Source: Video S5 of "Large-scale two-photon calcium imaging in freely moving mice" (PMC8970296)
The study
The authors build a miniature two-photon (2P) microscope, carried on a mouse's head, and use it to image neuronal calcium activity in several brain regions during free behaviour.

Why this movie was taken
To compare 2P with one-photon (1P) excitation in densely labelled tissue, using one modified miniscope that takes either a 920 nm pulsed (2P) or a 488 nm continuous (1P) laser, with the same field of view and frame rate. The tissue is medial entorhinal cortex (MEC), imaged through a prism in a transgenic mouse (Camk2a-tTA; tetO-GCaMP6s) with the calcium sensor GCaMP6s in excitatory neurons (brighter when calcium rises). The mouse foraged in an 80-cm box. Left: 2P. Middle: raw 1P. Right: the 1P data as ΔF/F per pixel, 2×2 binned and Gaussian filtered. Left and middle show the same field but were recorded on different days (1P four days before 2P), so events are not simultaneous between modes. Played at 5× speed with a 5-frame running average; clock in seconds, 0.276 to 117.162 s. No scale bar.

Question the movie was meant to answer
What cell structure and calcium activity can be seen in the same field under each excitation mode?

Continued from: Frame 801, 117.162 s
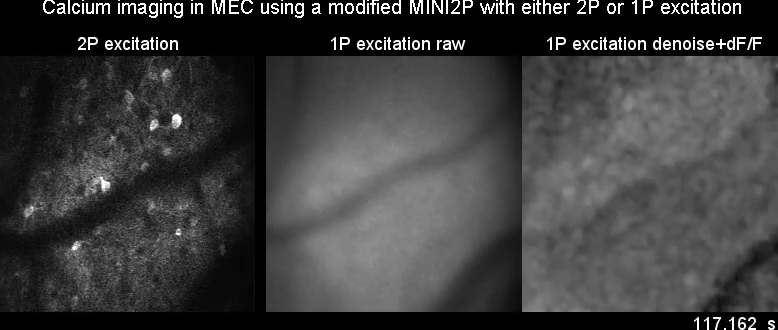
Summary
MEC excitatory neurons carry activity as changing sets of spiking cells. Spikes admit calcium, GCaMP6s brightens, and the signal fades over seconds as firing slows and calcium is cleared; a typical 2P event lasted about 3 s, with some lasting 8 s or more. Under 2P, activity alternated between bouts and lulls. Scattered somata were bright at 0.276 s and few near 28.9 and 36.2 s. A new ensemble switched on within a second at 37.2 s and was mostly quiet by 43.1 s. A dense group beside the vessel dominated at 52 to 54 s and returned near 80, 97.6 and 102.7 s with changing members, and many separate neurons were active at 117.2 s. Ring-shaped somata, and processes that were probably dendrites, joined some bouts. The whole 2P field also dimmed by about a fifth near 34.5 and 90.7 s, probably partly from focus or light. Spatial tuning could cause the turnover, but no position data are shown.

In the separate 1P recording, raw tissue stayed a haze with dark vessels, yet its overall light fell and recovered repeatedly, by 10 to 30%, near 27, 39, 64, 77, 99.5 and 105.5 s. ΔF/F followed these swings, with occasional compact spots between and sometimes through them.

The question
The movie answers the structural question clearly. Under 2P, individual somata, nuclear-excluded rings and thin processes stand out, with separate transients (0.276, 70.3 and 117.2 s). Raw 1P resolves vessels but no convincing somata, because fluorescence from above and below focus is mixed in. ΔF/F recovers compact spots, as at 49 to 55 s and 94 to 97 s, which are probably neurons or blends of several. Their local rise in raw tissue is only about 4 to 6%, smaller than the field-wide swings, whereas active 2P somata brighten roughly threefold on the displayed scale.

For activity, the answer is partial. The modes were recorded four days apart and processed differently, so the movie cannot show which neurons 1P missed or whether its spots match 2P cells. Black ΔF/F is not silence: at 37 to 41 s a compact patch persisted in the raw tissue.

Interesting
1. Neurons return. A soma far above the vessel is bright at 0.276, 70.3 and 94.2 s, and one below it at 0.276, 7.2 and 113 s; about two thirds of roughly 90 clearly active sources had at least two separate bouts. This could reflect repeated visits to preferred places or directions. Recurrence is secure, its cause unknown; aligning traces with position and heading would test it.

2. Neighbours sometimes brighten together, especially beside the vessel (52 to 54, 80 and 97.6 s). Across the movie, 2P traces within about two soma widths are more correlated than time-shifted ones, but the excess disappears once local surroundings are subtracted, so shared neuropil light or shared input could each explain it. In other MEC recordings grid cells cluster anatomically while head-direction, border and object-vector cells intermingle (PMC8851479). Longer recordings with cell types identified would test it.

3. The largest 1P dips (near 39 and 64 s) are nearly uniform, spare the vessels slightly and last 5 to 9 s, so extra blood is unlikely to be their main cause. Light delivery, focus or field-wide neuropil calcium are better candidates. Briefer vessel-edge changes (52.4 and 104.5 s) may be vascular, and paired rims at 70.3 s show displacement. The dips are clear, but their cause is uncertain. A calcium-insensitive fluorophore, vessel-diameter imaging and head acceleration recorded together could separate these.

